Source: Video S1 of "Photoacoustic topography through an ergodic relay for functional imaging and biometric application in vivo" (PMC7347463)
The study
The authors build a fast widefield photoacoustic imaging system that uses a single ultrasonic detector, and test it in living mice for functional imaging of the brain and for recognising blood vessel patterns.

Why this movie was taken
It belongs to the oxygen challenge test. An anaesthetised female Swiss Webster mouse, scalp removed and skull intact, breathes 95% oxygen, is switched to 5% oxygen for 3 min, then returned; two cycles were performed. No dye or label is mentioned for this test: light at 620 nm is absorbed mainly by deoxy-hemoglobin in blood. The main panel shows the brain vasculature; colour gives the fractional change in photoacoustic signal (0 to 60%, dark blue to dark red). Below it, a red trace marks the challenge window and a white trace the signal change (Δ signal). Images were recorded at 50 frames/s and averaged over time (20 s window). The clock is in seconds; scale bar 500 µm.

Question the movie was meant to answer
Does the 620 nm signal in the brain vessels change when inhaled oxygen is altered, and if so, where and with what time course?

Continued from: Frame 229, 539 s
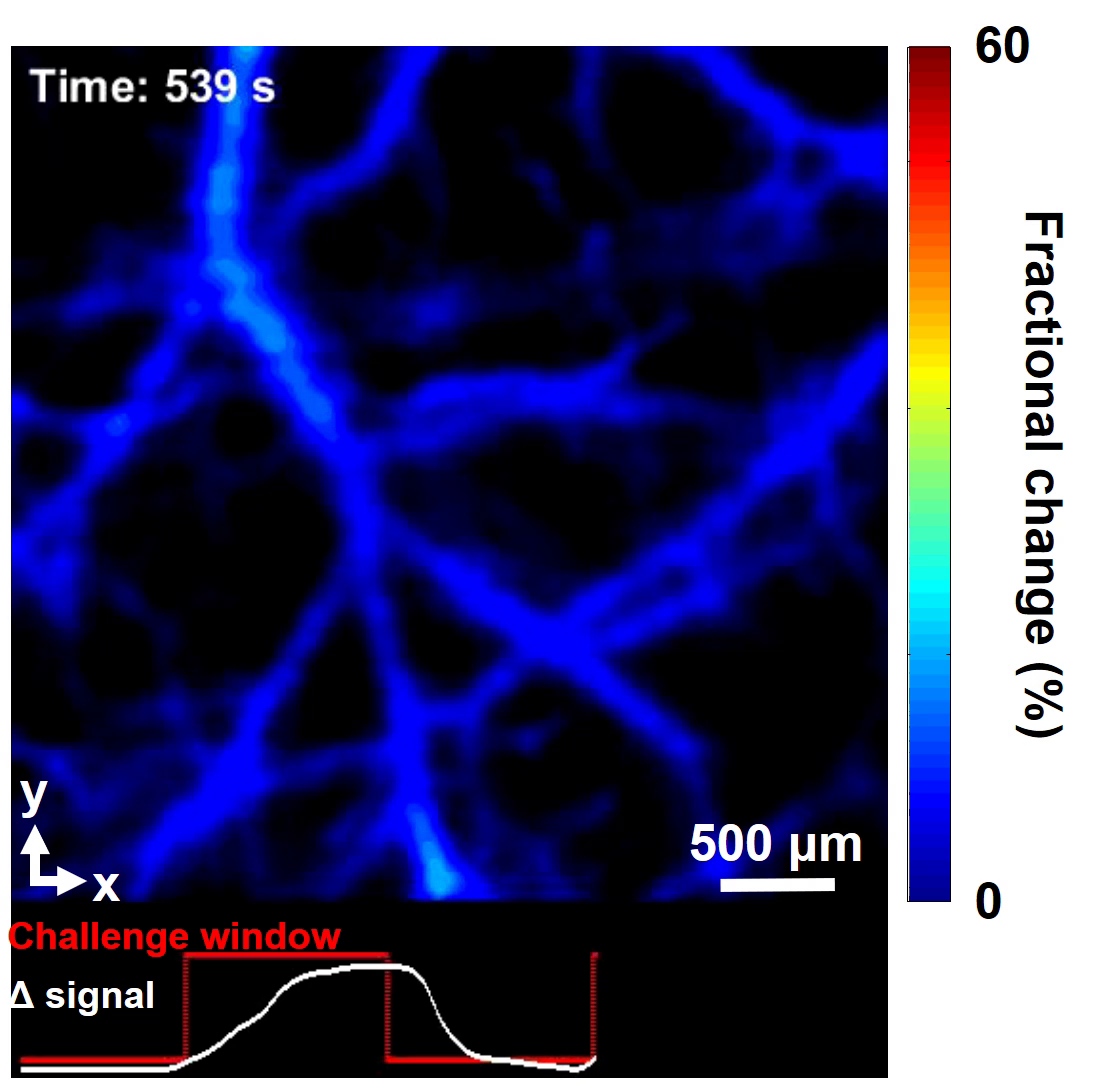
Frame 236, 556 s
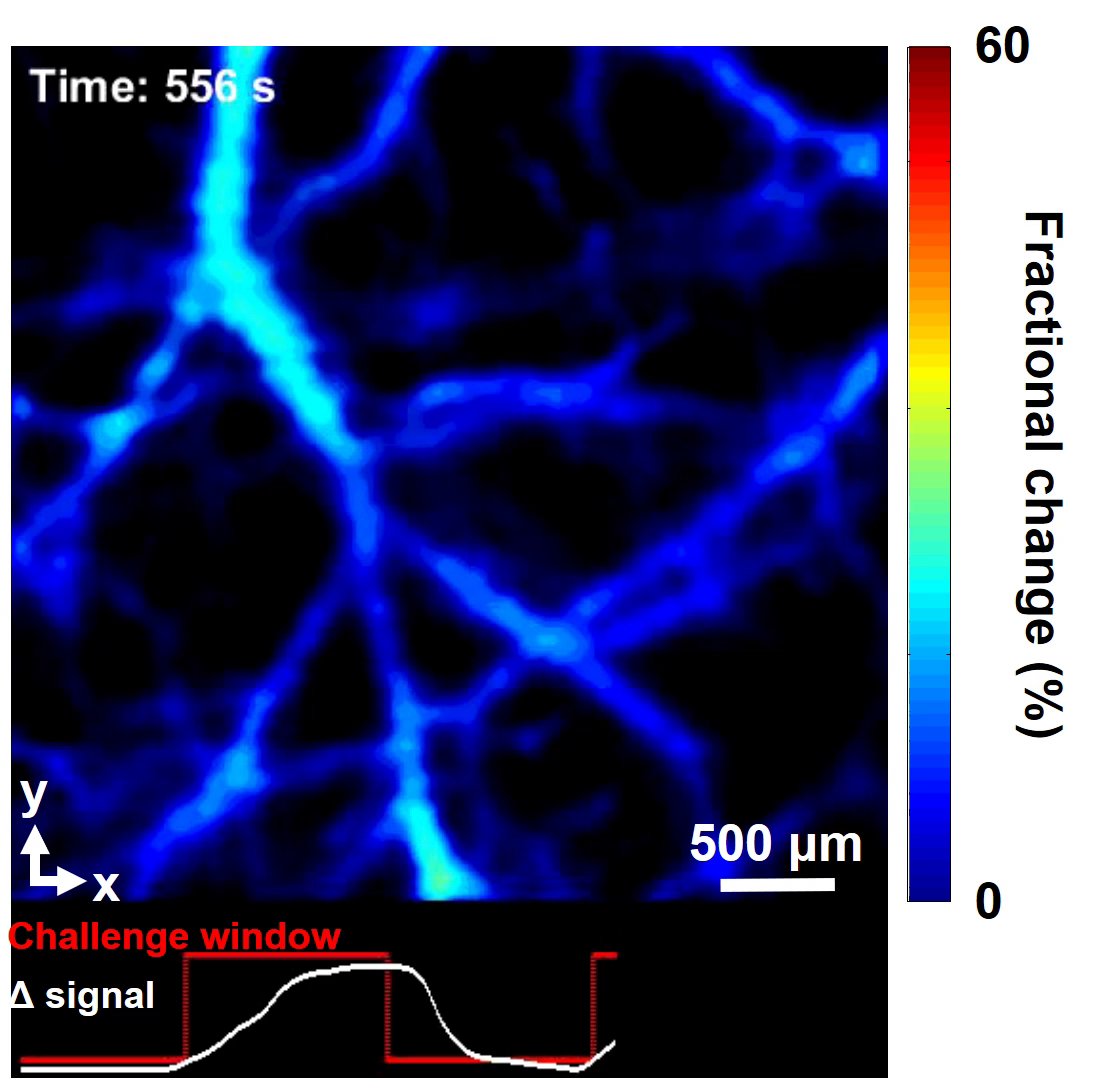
The cortical blood desaturates a second time, and the network repeats the broad order of the first. With the challenge still on, the broad trunk climbs from 12-17% to roughly 22% above baseline, its edge end to about 25%. The left-hand branch follows by about 542 s, the branch crossing and lower branches by 547-549 s, and the remaining side branches by 553-556 s. The trunk's narrow middle again comes late.

The trunk-first, middle-late order suggests stable vessel properties: starting saturation, where each vessel sits on the binding curve, or signal weighting. A wandering blood front or random drift fits less well. The finer order is less fixed: the left-hand branch now precedes the crossing, whereas the two rose almost together the first time. The separate sites again point to a shared fall in arterial oxygen.

Δ signal has regained about a quarter of its first rise some 30 s after its own upturn, against about 50 s in cycle one. The vessels show no such haste: the trunk takes about 34 s to go from 7% to 22%, compared with 22 s before. With trace and map disagreeing, a faster second desaturation, for instance from depleted tissue oxygen stores or stronger breathing, is not supported.

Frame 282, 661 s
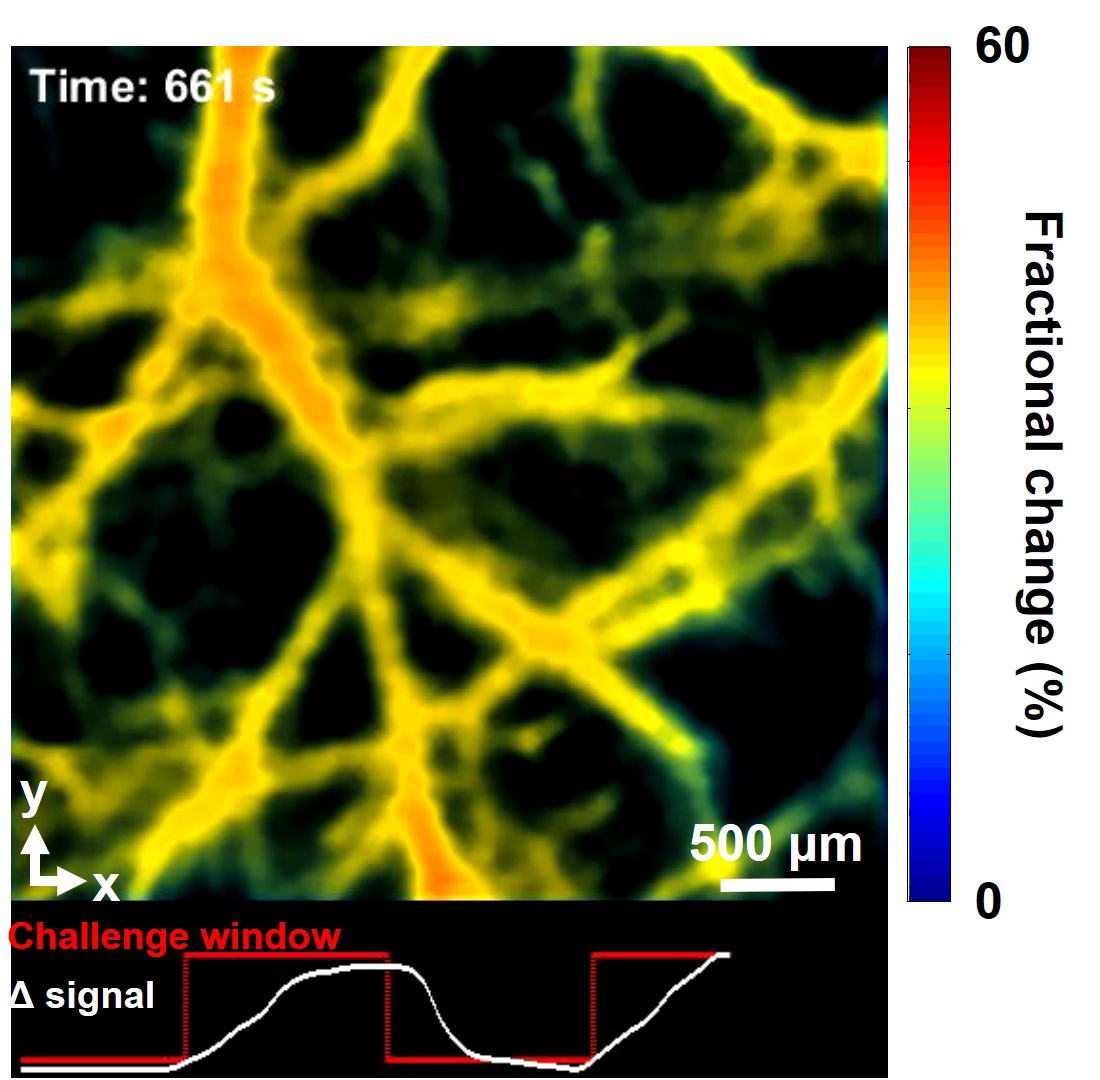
The cortical blood goes through its main second desaturation while the challenge stays on. The broad trunk climbs from 22-25% to about 37% above baseline by 591 s, then slows to 42-43% by 661 s. Branches lag, then reach 37-41%, though the far end of the branch beyond the crossing stays lower. The narrow middle catches up by about 609 s, as before.

The recurrence of nearly the same ceiling suggests a reproducible balance between oxygen uptake, cerebral flow and neuronal consumption at this inhaled oxygen. It also argues against lasting impairment from the first exposure.

Δ signal climbs almost linearly, then flattens abruptly near 650 s, about a tenth above its first plateau. Slightly deeper hypoxia or extra blood volume could explain the excess, but the vessels show no clear match; the sharp stop at the top of the plot may be clipping.

The trunk reaches 37% about one minute after the marker in both cycles, which again gives no clear support for quicker gas delivery or depleted oxygen stores.

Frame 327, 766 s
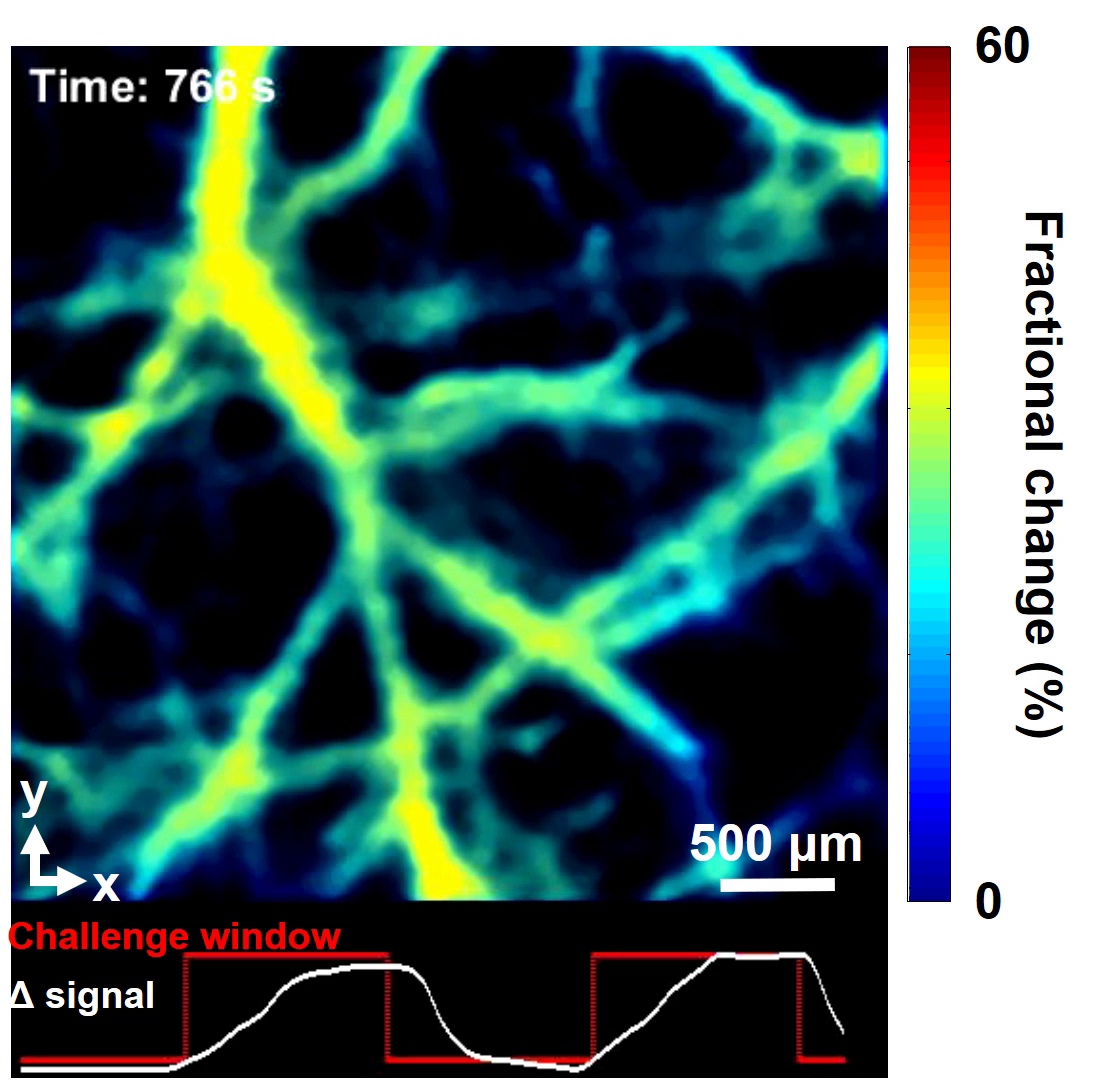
The cortical blood holds its second low-oxygen plateau, then reloads oxygen again around the end of the challenge at about 724 s. The broad trunk stays near 42-45% until about 696 s. A slight fade beginning near 700 s is clear by 724-731 s and then accelerates, leaving the trunk at about 36-37% and most main branches at 29-35% above baseline by 766 s. Branch ends and fine branches fall lowest, to about 17-26%, as in the first recovery.

This repeated order fits a trunk draining tissue that still extracts oxygen, while better-oxygenated blood refills smaller vessels; signal weighting could contribute. Reversal in both cycles strongly links the main response to inhaled oxygen.

The Δ signal trace stays flat until about 730 s while vessels already fade, which supports clipping, then loses about two-thirds of its rise. The map's fade starts some 20-25 s before the marker, earlier than at the first switch back, so marker timing or averaging rather than physiology probably sets these onsets.

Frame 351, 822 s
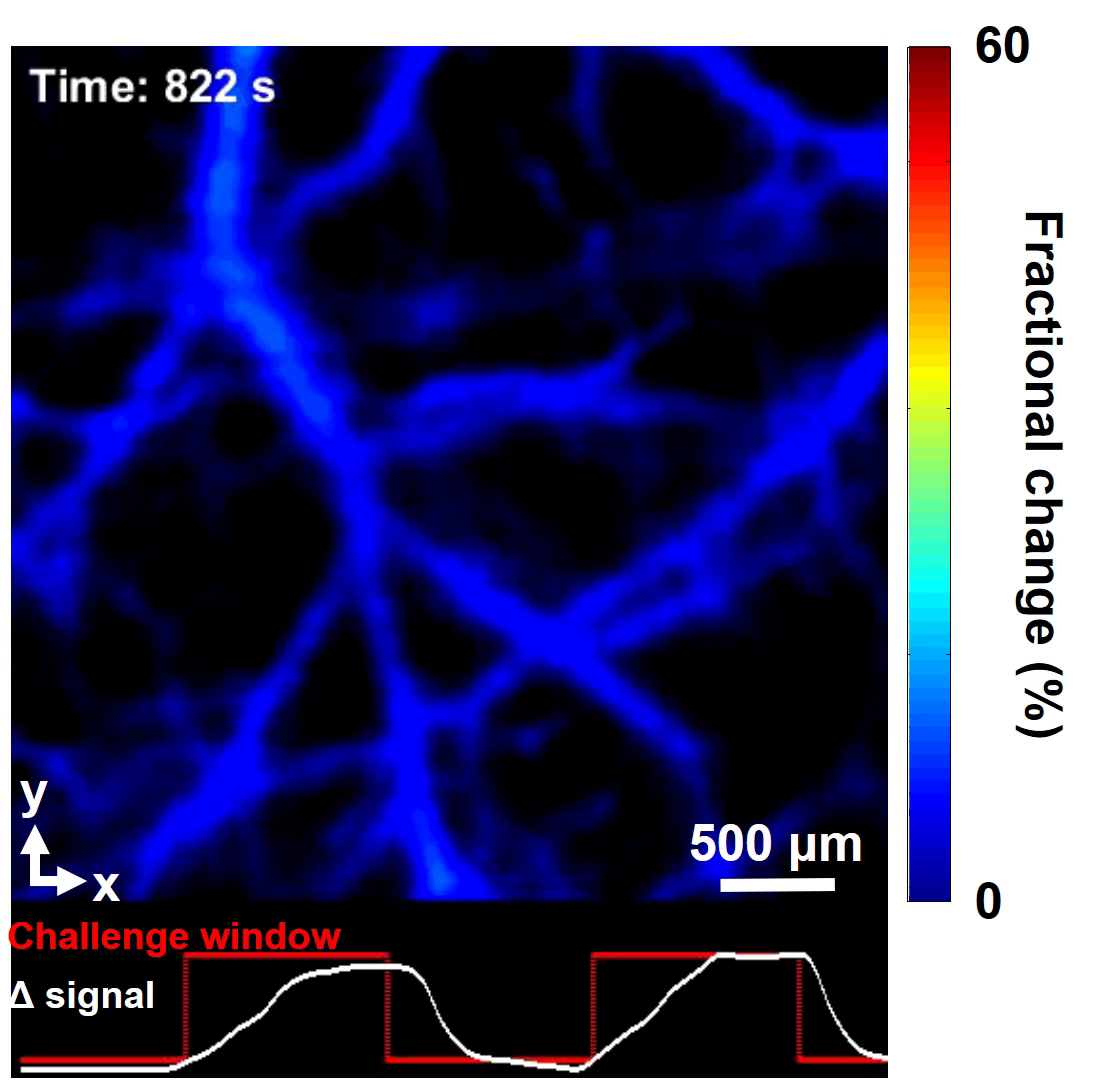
The cortical blood reloads most of its remaining excess deoxy-hemoglobin, repeating the first recovery. The broad trunk falls from about 36-37% to 10-11% above baseline and most main branches from 29-35% to about 7%, steepest between 784 and 801 s, then slowing. This fits arterial hemoglobin returning to its saturated plateau, with venous blood and probably tissue oxygen stores catching up more slowly.

The trunk clears last, but its narrow middle fades before both ends, having also risen after them. Continuous venous blood should not differ so much over this distance, so mixing with neighbouring tissue or vessels probably adds to any true saturation difference.

These levels come about 20 s sooner after the marker than in cycle one. Since the decline has a similar shape, variable switch timing is likelier than improved physiology.

Δ signal again falls well ahead of the vessel map, and its plot runs out near 800 s about a tenth of the rise above its start. Inhaled oxygen thus drives a network-wide, largely reversible response, though full return after the second challenge is not shown.

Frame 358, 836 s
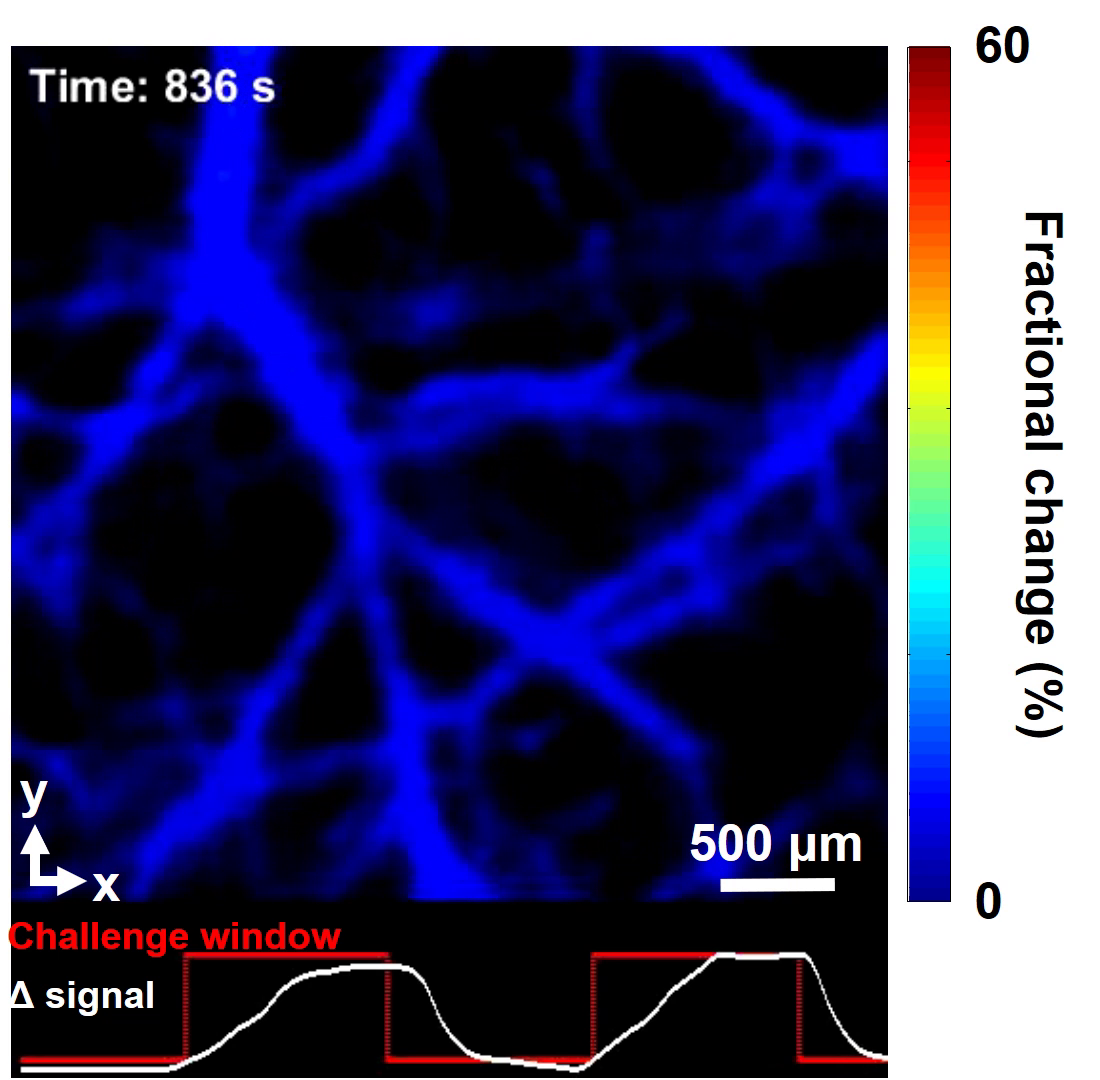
The cortical blood completes the same late stage of reoxygenation as in the first recovery, with the broad trunk losing its lead over the branches. The trunk falls from 10-11% to about 7% above baseline. Its edge end fades by about 829-833 s, and the last traces of excess in its upper core are nearly gone by 836 s, while the branches lose perhaps one percent. If this trunk is a draining vein, its remaining excess deoxy-hemoglobin is clearing as tissue oxygen and cerebral flow settle, though a small fall in blood volume could look alike.

The trunk reaches this level about 112 s after the switch back, against about 130 s in the first cycle, which keeps the offset of about 20 s and again favours switch timing over altered physiology.

The Δ signal trace had already reached the end of its plot, so it adds nothing here. The vessels still sit several percent above their original baseline. After the first challenge they stalled near this level too, without returning further before the next one, so the residual repeats rather than grows; whether it is a real deficit, altered blood volume or a scale effect is open.

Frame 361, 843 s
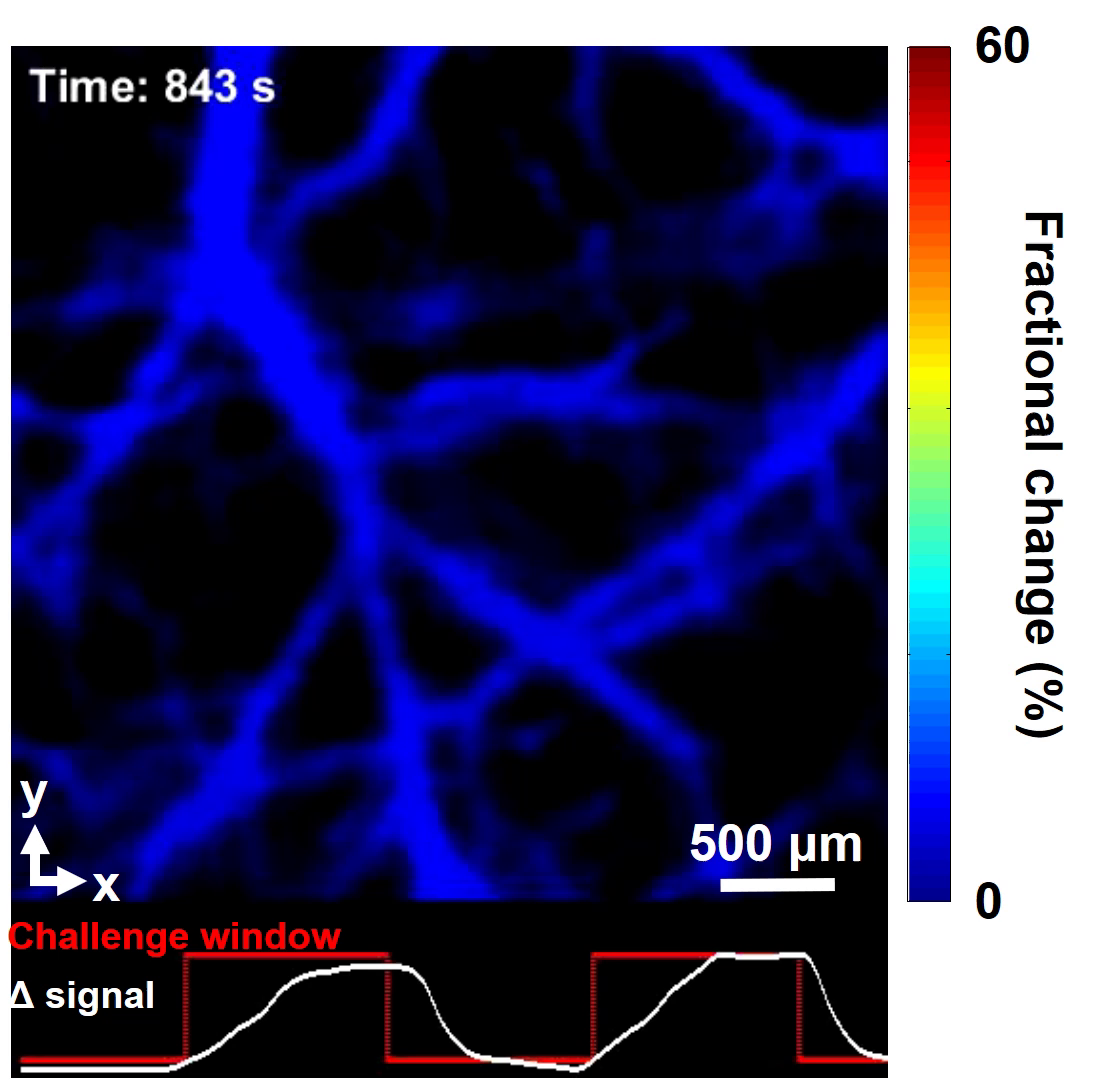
The cortical blood is in the slow tail of its second reoxygenation and changes very little over these 7 s. The last speck of excess in the broad trunk's upper core is gone by 840 s, leaving its upper length evenly near 7% above baseline, while the branches fade by perhaps half a percent, barely beyond what this map can resolve.

The even fade suggests a shared process, such as tissue oxygen stores refilling or cerebral flow and blood volume settling, with arterial hemoglobin probably already close to full saturation. One wavelength cannot separate these. The rate resembles the same stage of the first recovery, with no sign that a second exposure slowed reoxygenation.

The vessels still sit several percent above their original baseline, and Δ signal, its plot already complete, ends slightly above its start. The second response is therefore mostly reversed by 843 s, but its full return is not shown.

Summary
Cortical vessels carry hemoglobin loaded in the lungs and partly unloaded by brain tissue. At 620 nm deoxy-hemoglobin dominates absorption, so falling saturation raises the signal, though blood volume can contribute. The network stayed within a couple of percent of baseline until a faint shared drift from about 115 s. After the first challenge marker (about 163 s), the broad trunk rose to 41-43% and most branches to 37-40% by 294 s. Around the end of the challenge (about 346 s) the network began to reload oxygen, falling to about 7-12% by 462 s and stalling near 5-7% by about 490 s; Δ signal alone returned to its start, near 515-520 s. The second challenge (about 536-724 s) repeated the rise, to 42-45% in the trunk, and the reversal, leaving roughly 5-7% in the main vessels at 843 s.

Map and Δ signal do not follow one fixed relation. At half the first trace rise the trunk sits near 37% both rising and falling, which suits a compressive scale, but at a quarter it is about 26% rising and 36% falling. A map delay of about 10-15 s removes much of this mismatch, yet the map leaves both plateaus before the trace does. The reason is not shown.

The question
Yes: the 620 nm signal rises largely reversibly throughout the visible vessels when inhaled oxygen falls, most in the broad trunk. Frames at 14, 294, 399, 661 and 843 s show this. The first-cycle trace takes roughly 100 s to approach its plateau, first dips about 13 s after the switch back and is mostly down by 425-430 s.

The movie answers whether and where clearly, in one mouse over two cycles. Time course is partly answered: both rises begin before their markers, the map also begins to fade at or before both switch-back markers, the 20 s averaging blurs onsets, the second trace peak may be clipped, and the vessels do not return fully to their first baseline. One wavelength cannot separate desaturation from added blood or identify arteries and veins, and the fixed vessel outline cannot show dilation. In another mouse study, 3% oxygen lowered saturation in both arteries and veins and dilated them by only about 3-5% [PMC9110749].

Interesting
1. Δ signal falls faster than it rises (10-90% change in the first cycle: roughly 70 versus 100 s; upper part about twice as fast in both cycles). Oxygen-rich gas may resaturate arterial blood quickly, with hypoxia-raised flow speeding washout. The vessel map does not show this asymmetry (25-90% span: trunk about 66 s rising and 75 s falling, branches 43 and 56 s), so confidence in the physiology is low. Test with raw single-vessel traces, arterial oximetry, respiration and laser speckle flow.

2. The broad trunk brightens first and fades last in both cycles, while its narrow middle lags on rising and clears early. A draining vein with low starting saturation could explain the trunk's behaviour; signal weighting or display compression could explain both. This order is reliable, although the order among side branches is not identical between cycles; the venous reading is only moderately supported. Test with raw single-vessel traces, multiwavelength saturation and flow direction.

3. The vessels keep a similar excess of several percent after both recoveries, while the first-cycle trace fades fully over about 75 s from its last tenth. Lingering deoxy-hemoglobin or altered blood volume could explain it; repeated hypoxia gradually lowered baseline saturation in another mouse study, over 30 min [PMC9110749]. Confidence is low, since a compressive scale exaggerates small residuals. Test with tissue oxygen probes, an isosbestic wavelength and longer recovery.

